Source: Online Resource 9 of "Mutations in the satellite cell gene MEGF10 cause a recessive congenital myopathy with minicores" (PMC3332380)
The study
The authors look for the genetic cause of an unclassified recessive myopathy by linkage analysis and whole genome sequencing of a family. They then inject zebrafish with splice-blocking morpholinos against megf10 (MO1 to MO4) and examine body shape, swimming and muscle, comparing them with uninjected fish and fish given a standard control morpholino.

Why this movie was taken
It is one of a set of movies of touched fish from the different treatment groups and doses. It shows a zebrafish at 4 days post-fertilization treated with 3 ng of MO1, which targets the intron 4–exon 5 junction of megf10. The image is a single greyscale panel, with no fluorescent marker described. The paper does not say what is used to touch the fish. Frame interval, playback speed and scale are not stated; a tiny mark at the lower left is unreadable.

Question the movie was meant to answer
What does the body and tail of this fish look like, and how, if at all, does it move when touched?

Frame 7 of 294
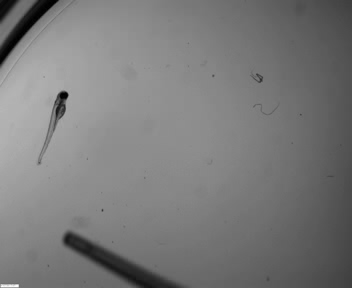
The system is the touch-escape machinery of a 4-day-old zebrafish larva. In normal larvae, touch excites trigeminal neurons in the head or Rohon-Beard and dorsal root ganglion neurons in the trunk and tail. These drive the Mauthner and related hindbrain cells or spinal circuits, and motor neurons then contract the segmented axial muscle on one side. The body bends sharply within milliseconds, and alternating tail beats carry the fish away.

MO1 blocks megf10 splicing at the intron 4–exon 5 junction. In mammals, MEGF10 is a transmembrane protein of muscle satellite cells that influences myoblast proliferation and differentiation, so this fish may have built weaker muscle. Touch tests the whole chain, so a poor response alone would not single out muscle.

The larva is now untouched, with the probe still well behind its tail. It has a pigmented eye, remaining yolk and an elongated trunk, so its basic body plan has formed. The trunk is only gently bowed and tapers to a narrow tail. Eye and ventral yolk appear in profile, so it is probably lying on its side; weak postural control or an uninflated swim bladder could explain this, but so could simple resting. One frame cannot show whether it can move.

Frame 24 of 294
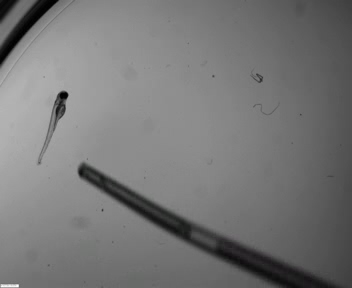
The larva's escape circuit has not produced any visible movement yet. Its head, trunk and tail tip keep the same position and gentle bow while the probe advances to about half a body length from the tail. The probe sharpens as it nears, so it has probably been lowered toward the fish's depth, but no meniscus surrounds its shaft, so it is probably still in air above the water.

By this age zebrafish lateral-line hair cells can generally detect flow, and strong flow can recruit the same hindbrain escape neurons. A probe in air would barely stir the water around the fish, so neither those hair cells nor the skin's touch neurons need have been stimulated. Healthy larvae of this age also often rest between swimming bouts. The stillness is therefore a pre-touch baseline and not evidence of weak muscle. The unchanged side-on posture means no righting movement was made either, but that does not separate rest from poor postural control.

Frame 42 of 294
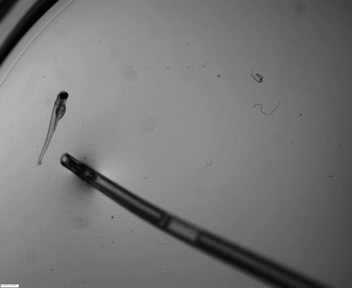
The larva still makes no movement, although its surroundings have now been mechanically disturbed. The probe tip breaks the water surface at frame 31: a curved meniscus bends the light around the shaft, and nearby floating specks shift.

This is the first plausible flow stimulus for the lateral-line hair cells, yet the head, trunk and tail keep the same gentle bow, with no bend or tail flick. The file holds each camera picture for six frames, so only three new pictures cover this interval and a very brief twitch could fall between them. The specks may be riding at the surface, so little flow may have reached the larva, and healthy larvae often ignore weak flow. The tip now rests beside the tail without touching it, so the skin's touch neurons remain untested and the stillness cannot yet be blamed on muscle.

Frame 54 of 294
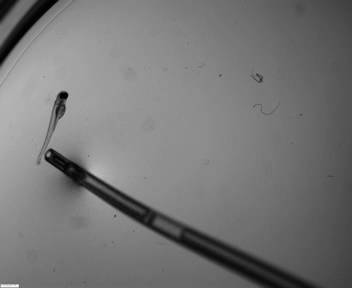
The larva still gives no escape response, even with the probe almost against the side of its tail. The tip closes in over two short advances, around frames 42–44 and 48–50, then holds just short of the tail. Head, yolk and trunk stay in place with no C-bend or tail beat. The tail end is at most displaced very slightly away from the probe. Because it goes no further and no trunk bend accompanies it, water pushed ahead of the tip probably moved it passively, rather than muscle contraction.

This is a stronger flow stimulus for the tail's lateral-line hair cells than before, so the lack of response is somewhat more notable. Healthy larvae can still ignore slow, weak flow, though, and a fast escape could in principle start later. Clear skin contact is not visible, so the Rohon-Beard and dorsal root ganglion touch neurons have probably not been tested, and the stillness cannot yet be assigned to muscle, nerve or sensation.

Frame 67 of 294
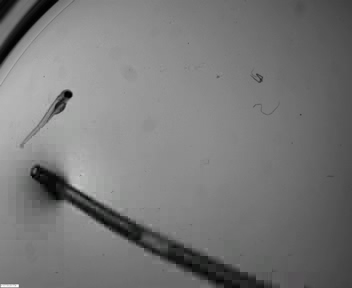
The larva has now been pushed on the tail and shows no escape response. The probe reaches the side of the tail at frame 55 and has pushed it further sideways at frame 61. The body swings a little over 20° around the nearly stationary head, toward the side the probe is pushing. This is most simply passive pivoting: the trunk turns almost as a rod, probably stiffened by the notochord, with no C-bend or tail beat. The push is covered by only two camera pictures, each held for six frames, so a bend lasting milliseconds could be missed, but a normal escape would have carried the fish away.

When the probe has withdrawn at frame 67, the larva is where it was left, neither swimming nor righting itself. Rohon-Beard and dorsal root ganglion touch neurons have probably been stimulated, so the stillness is now more meaningful. Weak axial muscle would fit, but so would failed sensation, central or neuromuscular transmission, or general morpholino toxicity. The slow push may also have been a weak stimulus.

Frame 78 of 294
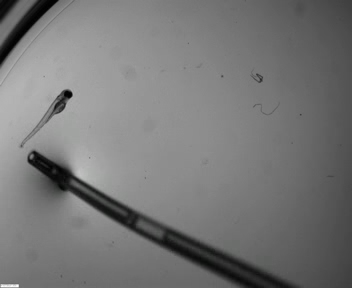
The larva makes no delayed response to the push. Its head, yolk and trunk hold the side-on pose in which the probe left them, and the tail tip shows no flick, swim bout or righting movement. Touch-evoked escapes in healthy larvae normally start within tens of milliseconds, so a late answer to that first contact is now unlikely, although the frame interval is unknown.

Between frames 71 and 73 the probe moves back toward the tail, then holds just short of it. The lateral-line hair cells may have received another weak flow stimulus, but the skin's touch neurons have not visibly been contacted again. This stillness therefore extends the failed first trial rather than adding a second one. It still cannot separate weak axial muscle from a sensory, neural or general toxic effect of the morpholino, and it does not show whether the fish can contract its trunk at all.

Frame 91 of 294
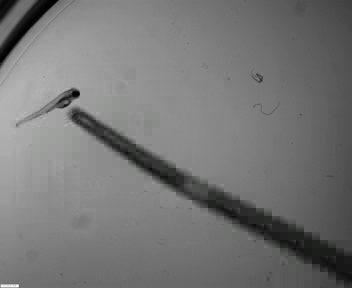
The larva has now been pushed on the tail a second time and again makes no visible escape, so the first failure was not a single missed trial. The probe lies against the tail at frame 79 and has swept it sideways at frame 85. The trunk turns another 20° or so, while the head shifts only slightly, as expected of a stiff body pivoting near the yolk. After the tip lifts at frame 91 the larva remains where it was left. The tip now looks close to the yolk, but its blur and the lost meniscus suggest it is above the water, not touching.

Contact is seen in two successive pictures, so the tail's touch neurons were probably excited, though a brief twitch between pictures could be missed. The stimulus may still have been too gentle: in the companion control movies, larvae also sit through two or more pictures of slow tail contact before they dart away. Weak axial muscle remains plausible, but so do sensory, neural or toxic defects. The trunk keeps its gentle bow, so no muscle contraction is yet evident.

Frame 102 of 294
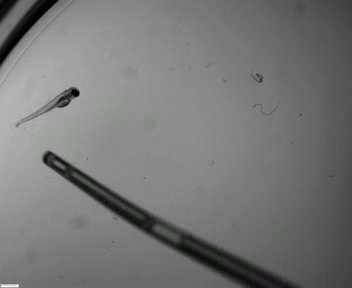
The larva makes no late response to the second push. Head, yolk and trunk stay within a very small shift of where the probe left them, with the trunk still gently bowed and side-on. There is no tail flick, swim bout or righting movement. As after the first push, this argues against a slow escape, since the touch reflex normally starts within tens of milliseconds.

Between frames 95 and 97 the probe moves from beside the yolk to the open space on the ventral side of the tail and then holds, clear of the body. Its sharper outline suggests it is being lowered again, but I see no meniscus, so it may still be in air and neither skin touch neurons nor lateral-line hair cells need have been stimulated. This is therefore probably a rest between trials. The larva's failure to right itself is consistent with weak axial muscle, but also with poor balance, a neural defect or general toxicity.

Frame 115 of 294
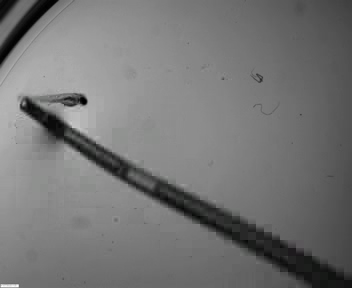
The larva is now being pushed on the tail a third time and again shows no clear escape movement. The probe enters the water by frame 104, confirming that it was still in air before, and settles beside the ventral edge of the tail by frame 111. Head and trunk stay still through frame 113, so the lateral-line hair cells' flow input, if it reached threshold, evoked no response.

Between frames 113 and 115 the tail is carried dorsally with the tip, and the body turns about 30°. The head shifts slightly the opposite way and the yolk moves a little forward. A stiff body pushed at one end would swing like this, and the trunk stays nearly straight rather than forming a C-bend. The forward shift could hide a weak contraction, because the motion is fast and the image coarse.

The ventral tail skin has probably been stimulated too. The repeated failure fits weak axial muscle, but sensory, neural or toxic defects remain possible.

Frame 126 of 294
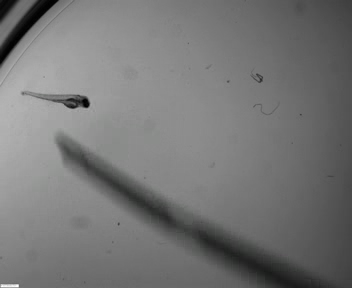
The larva gives no visible escape after the third push. The probe lies across its tail in a single camera picture, held to frame 120, so whether the body stayed still under that contact cannot be seen. What can be seen is the outcome: no swimming followed, although the tail's touch neurons were probably excited. That makes it less likely that the forward shift in the previous interval hid a strong contraction.

At frame 121 the probe has lifted out, and the larva has shifted headward by a few per cent of its length while its body has tilted about 5° more, tail dorsally. Water moving as the meniscus broke, perhaps with some drag on the tail, probably carried it passively; a weak twitch between pictures is possible but less likely.

Its freed trunk is slender and only gently bowed dorsally, so gross body curvature does not explain the immobility. Weak axial muscle still fits, as do sensory, neural or toxic defects.

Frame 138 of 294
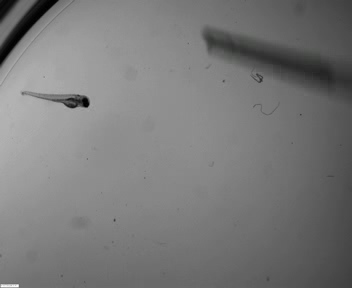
The larva stays inactive with the probe away from it: it makes no late answer to the third push, no spontaneous swim bout and no attempt to right itself. Head, yolk and trunk hold the same side-on pose while the probe leaves the ventral side and reappears by frame 134 well ahead of the head, toward the dorsal side. A few loose specks drift slightly, but the larva does not drift with them, so it is probably resting on the dish floor.

Healthy 4-day larvae swim in intermittent bouts, but this pause may be too short for their absence to mean much. The trunk remains translucent, which argues against long-dead, opaque tissue, although no heartbeat is resolvable to confirm viability. The new position may be preparation for touching the head. That would recruit trigeminal neurons instead of the tail's touch neurons, and so help show whether the failure is limited to tail sensation.

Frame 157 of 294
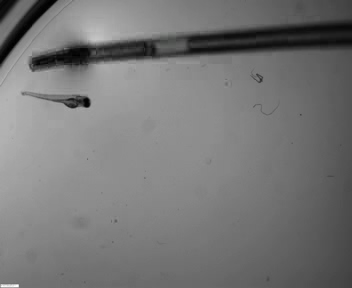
The larva stays motionless through an undisturbed pause and then through the start of a new approach. While the probe is out of view in the picture held over frames 139–144, the fish makes no spontaneous swim bout and no righting movement, although the pause may again be too short for that to mean much.

The probe has entered the water on the dorsal side by frame 145, with a meniscus around its shaft. It is closer at frame 151 and, at frame 157, has slid tailward with a motion-blurred tip, staying clear of the skin. The lateral-line hair cells may therefore have received flow, but no C-bend or tail beat follows. Head and tail shift by only about one per cent of body length and then come back as the probe enters and advances, so light bending at the disturbed surface explains this better than contraction.

My guess that the head would be touched now looks less likely, since the tip lies beside the tail. Touch neurons have not been visibly tested again, so weak muscle remains unseparated from sensory, neural or toxic defects.

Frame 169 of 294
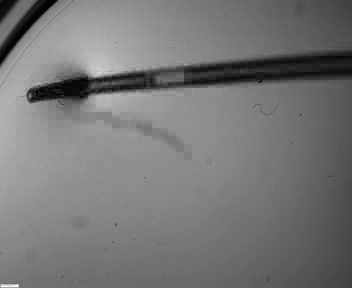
The larva makes its first escape, so its axial muscle can contract. In the picture held to frame 168 it lies on its side while the probe settles lower beside its back. In the next picture, at frame 169, the probe lies across where the tail and trunk were, and the larva is gone from that spot. A faint curved trail leads forward from near its former head for about one and a half body lengths. It is best read as the motion blur of a fish crossing that distance within one camera exposure, which hides body shape and individual tail beats. In the companion movie of a larva given the standard control morpholino, a touch is followed by the same kind of trail.

The path runs well beyond the probe's short sweep and bends away from it by about 40°, which favours swimming over a passive shove, although a push or water surge could contribute. Contact is hidden, but touch neurons of the trunk or tail, perhaps with lateral-line flow input, probably triggered the response.

This corrects the impression of immobility from earlier notes: complete paralysis or sensory loss now looks unlikely. A raised response threshold or weak, inconsistent output remains possible, and neither singles out muscle.

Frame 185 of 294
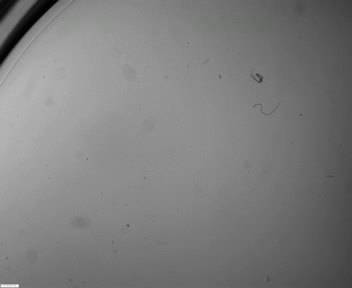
The larva has left the whole field of view, which fits a sustained escape swim rather than one twitch. Its motion trail belongs to the single camera picture held to frame 174. In the next picture, at frame 175, the probe has lifted away and no head, yolk or tail is visible, and the fish has not returned by frame 185. Crossing such a distance normally takes repeated left–right tail beats, so spinal circuits, motor neurons and axial muscle probably worked together for at least a short bout.

Being pushed or carried off by the probe is less likely but not excluded, as the blurred tip shows no obvious larva attached.

Three pushes without escape before this suggest an unreliable response or high threshold, rather than paralysis. Tail-beat strength, righting and swimming endurance remain unseen, so a milder muscle weakness is still possible.

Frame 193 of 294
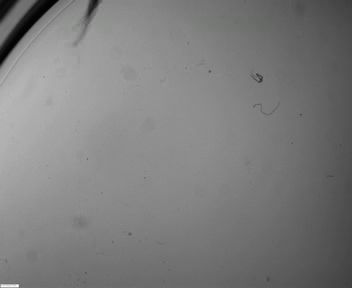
The larva swims again, with no probe in view, so its motor system can drive repeated, fast bouts. It is back in the field at frame 187, either by swimming in or because the recording was cut. In that one picture, held to frame 192, its trunk is nearly straight, its tail tip slightly hooked and its outline slightly soft, so it may be gliding rather than at rest.

In the next picture, at frame 193, it has gone from there, and its yolk and tail are leaving at the field edge ahead. The tail is blurred and splits into faint limits, as expected of a tail beating from side to side. The larva has covered about 2.5 body lengths between two successive pictures, which needs strong, probably repeated trunk contractions, though the time between pictures is unknown. The trigger may be spontaneous hindbrain–spinal activity, vibration or flow.

Both eyes now show, with the yolk bulging to one side, so the larva has rolled at least partly upright. This weakens my earlier suggestion of persistently poor postural control. A raised touch threshold or variable responsiveness now fits better than severe muscle weakness, but mild weakness remains possible.

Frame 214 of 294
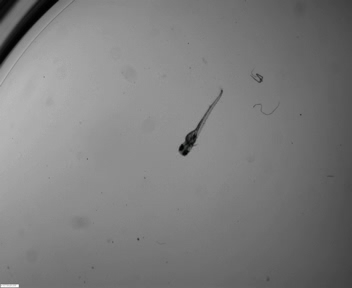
The larva swims back into view and slows to a near stop, giving clear evidence that its axial muscle works. The tail at the field edge stays in one picture held to frame 198. At frame 199 a small dark part of the body shows at the same edge more than a body length along it, so the fish has moved and probably turned out of sight. At frame 205 it is well inside, headed away from that edge. Its tail blurs into a fan that widens toward the tip, as expected when trunk muscle bends the body from side to side, although single contractions are not resolved. At frame 211 it is slightly further on, turned about 15°, and sharp, so the bout was short, as larval bouts usually are. The trigger is unseen: spontaneous activity or an off-screen touch could have caused it.

The larva shows both eyes and a nearly straight trunk with a slightly hooked tip, so it is again at least partly upright. Severe muscle weakness now fits poorly, but reduced power or endurance remains possible.

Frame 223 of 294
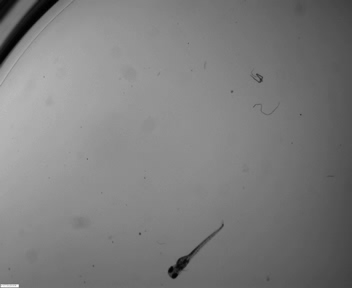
The larva makes another swim bout with no probe in view, and its axial muscle now shows its work more clearly. At frame 217 it has advanced more than a body length. Its blur pinches near the front of the trunk, widens at the head and splits at the tail into faint limits. A body rocking about a pivot would look like this, with the tail lingering at each extreme, so left and right trunk muscles are probably contracting alternately under spinal control.

At frame 223 it has moved about half a body length further, changed heading by nearly 50°, and lies nearly straight with both eyes visible. The trigger may be spontaneous hindbrain drive or unseen flow.

Each camera picture is held for six frames and the time between pictures is unknown, so true speed and beat rate cannot be read. Repeated swimming argues further against severe weakness, though not reduced force.

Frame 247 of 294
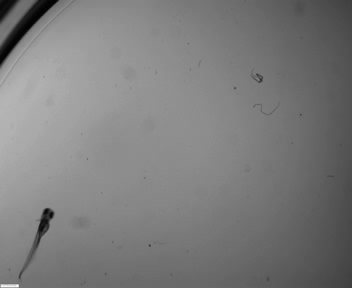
The larva makes a swim bout out of view, pauses, then swims back in, so its hindbrain and spinal circuits can produce both propulsion and turning. It has gone by frame 229, while specks near its former position shift as if its wake stirred the water. A small dark shape at the field edge, probably its head, keeps the same place in two successive pictures, from frame 235 to 246, so the fish is truly resting there. At frame 247 the larva is about one body length further in.

Its heading has nearly reversed since frame 223, so it turned while out of view, which probably required stronger or longer contraction of trunk muscle on one side, in one turn or several. The trunk is now gently curved with doubled, soft edges, as expected of a tail still beating, and a pectoral fin may project beside the head.

No probe is visible, so the trigger may be spontaneous, or an off-screen touch. Turning under its own power further weakens severe muscle weakness, but the yolk still bulges to one side, so slight imbalance or reduced force remains possible.

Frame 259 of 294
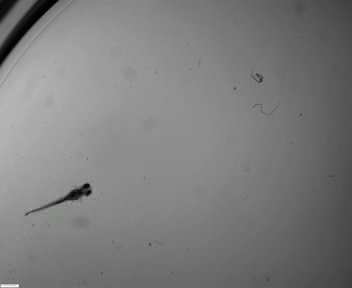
The larva makes another short swim bout with a turn, so its spinal circuits and axial muscle are again driving propulsion and steering without a visible probe. At frame 253 it is moving forward, its tail smeared into a fan with faint limits, as expected of alternating left and right trunk contractions. At frame 259 it is about two-thirds of a body length from its start and has turned about 45°, probably because contraction on one side was stronger or longer. The bout is caught in only one blurred picture, so beat rate and speed stay unmeasurable.

The larva now shows an eye on each side of the head, a more central yolk and fine projections that may be pectoral fins. It is therefore close to upright, which weakens my concern about imbalance. The trunk is nearly straight with a small hook at the tail tip. Repeated bouts argue against severe weakness, but contractile force remains untested.

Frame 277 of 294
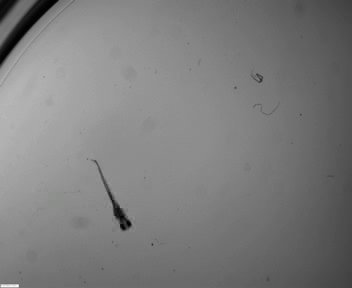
The larva rests, then makes another turning swim bout with no probe in view, so its spinal circuits and axial muscle are again driving propulsion and steering. It lies still from frame 259 to 268. By frame 271 the tail has blurred into a fan with several faint limits on both sides of the body axis, narrowest near the front of the trunk, as expected of alternating left–right contractions. By frame 277 it has moved about three-quarters of a body length and turned roughly 80–90°, a larger turn than the last and probably needing stronger contraction on one side.

The tail tip is hooked toward the same side before and after the bout. A fixed bend, perhaps a developmental or morpholino effect, explains this better than a held contraction. The earlier side-on pose could have hidden it.

Both eyes remain visible, so the larva is still roughly upright. Severe weakness fits poorly, but reduced force or a high touch threshold remains possible.

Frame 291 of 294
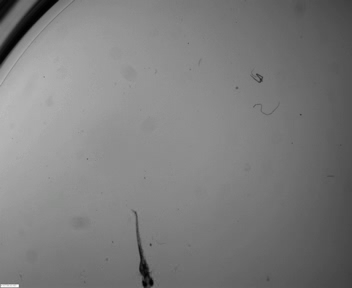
The larva rests upright, then makes another short forward swim bout with no probe in view, so its hindbrain and spinal circuits are still activating the axial muscle. It keeps its place in two successive pictures to frame 288, and at frame 289 it is about three-quarters of a body length ahead and sharply outlined, so probably near rest. It turns only about 15°, so left and right trunk contractions were probably more balanced than in the previous bout. The tail beats fall between pictures, and although a passive current could shift a larva, nearby specks barely move.

The tail tip stays hooked at a similar angle toward the same side, which strengthens the case for a fixed bend. The trunk's slight curve may be residual muscle tone or mild body curvature.

Repeated short bouts, with both eyes visible, argue against paralysis or severe weakness. The three pushes without escape still suggest unreliable responsiveness. Mild muscle weakness remains untested, and one fish cannot attribute either feature to megf10 loss.

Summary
In a zebrafish larva, touch neurons in the skin excite hindbrain and spinal circuits, and motor neurons then make the axial muscles contract on alternate sides, bending the trunk and driving swimming. This larva first lay on its side, nearly straight and motionless. Three tail pushes (frames 55–66, 79–90 and 115–120) turned it by about 20°, 20° and 30°, most simply as a passive rod, with no visible bend or escape. During a fourth encounter, near its back and tail, it left its resting place at frame 169, and its motion blur marks a fast, curved escape of at least one and a half body lengths. It was out of view by frame 175.

A larva, presumably the same one, was back at frame 187. Between frames 193 and 289 it made several short bouts with no probe visible. Its tail blurred into a fan or split limits at frames 193, 205, 217, 253 and 271, as expected of alternating contractions, and its turns implied uneven left and right drive. Between pictures it now rested roughly upright. Its motor system therefore worked, but its early touch responses were unreliable.

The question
The movie answers this partly. Body shape is fairly clear: the trunk is slender, elongated and nearly straight, without gross curvature (frames 7, 138, 214), though the tail tip is hooked toward one side (frames 214, 264, 291). The uninjected and control-morpholino larvae of the companion movies have straight tail tips. The touch response is mixed: three pushes caused only passive pivoting (frames 55–67, 79–91, 115–126), then a probable escape followed at frames 169–175, with contact itself hidden. Those two control larvae escaped in the first tail-contact episode of their movies, although each also sat through at least two pictures of slow contact first. Later swimming (frames 187–289) shows the fish is not paralysed, but its trigger is unseen. The file holds each camera picture for six frames and fast swimming blurs, so beat rate, speed and force cannot be measured and brief twitches could be missed. With one fish, neither feature can be attributed to megf10 loss or specifically to muscle.

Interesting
1. The larva gave no escape to three tail pushes, then swam repeatedly. Repeated touch normally weakens the larval escape by habituation (PMC6449028), so a response that comes late is the less expected order. It may have a high touch threshold, low arousal or earlier stimulation that sensitized it, or the slow pushes may have been weak stimuli. I am confident of the mismatch, not the cause. Calibrated head and tail touches, high-speed video and motor-nerve and muscle recordings, compared with controls, would separate sensory, central and muscle defects.

2. The larva lay on its side before its first escape but rested roughly upright later. Posture may depend on activity, or on marginal balance, buoyancy or muscle tone. The change is fairly clear, although the fish left view in between; the two control larvae showed both eyes before touch. Tilt tests, swim-bladder and inner-ear imaging, and timed righting would help.

3. The tail tip stayed hooked to the same side before and after bouts, and a small dark spot at the tip in the side-on pictures would fit the hook seen end-on. A fixed defect in notochord or tail muscle, or morpholino toxicity, is plausible; I am fairly sure it is fixed. Imaging under anaesthesia would test that, while RNA rescue and megf10 mutants would test specificity.

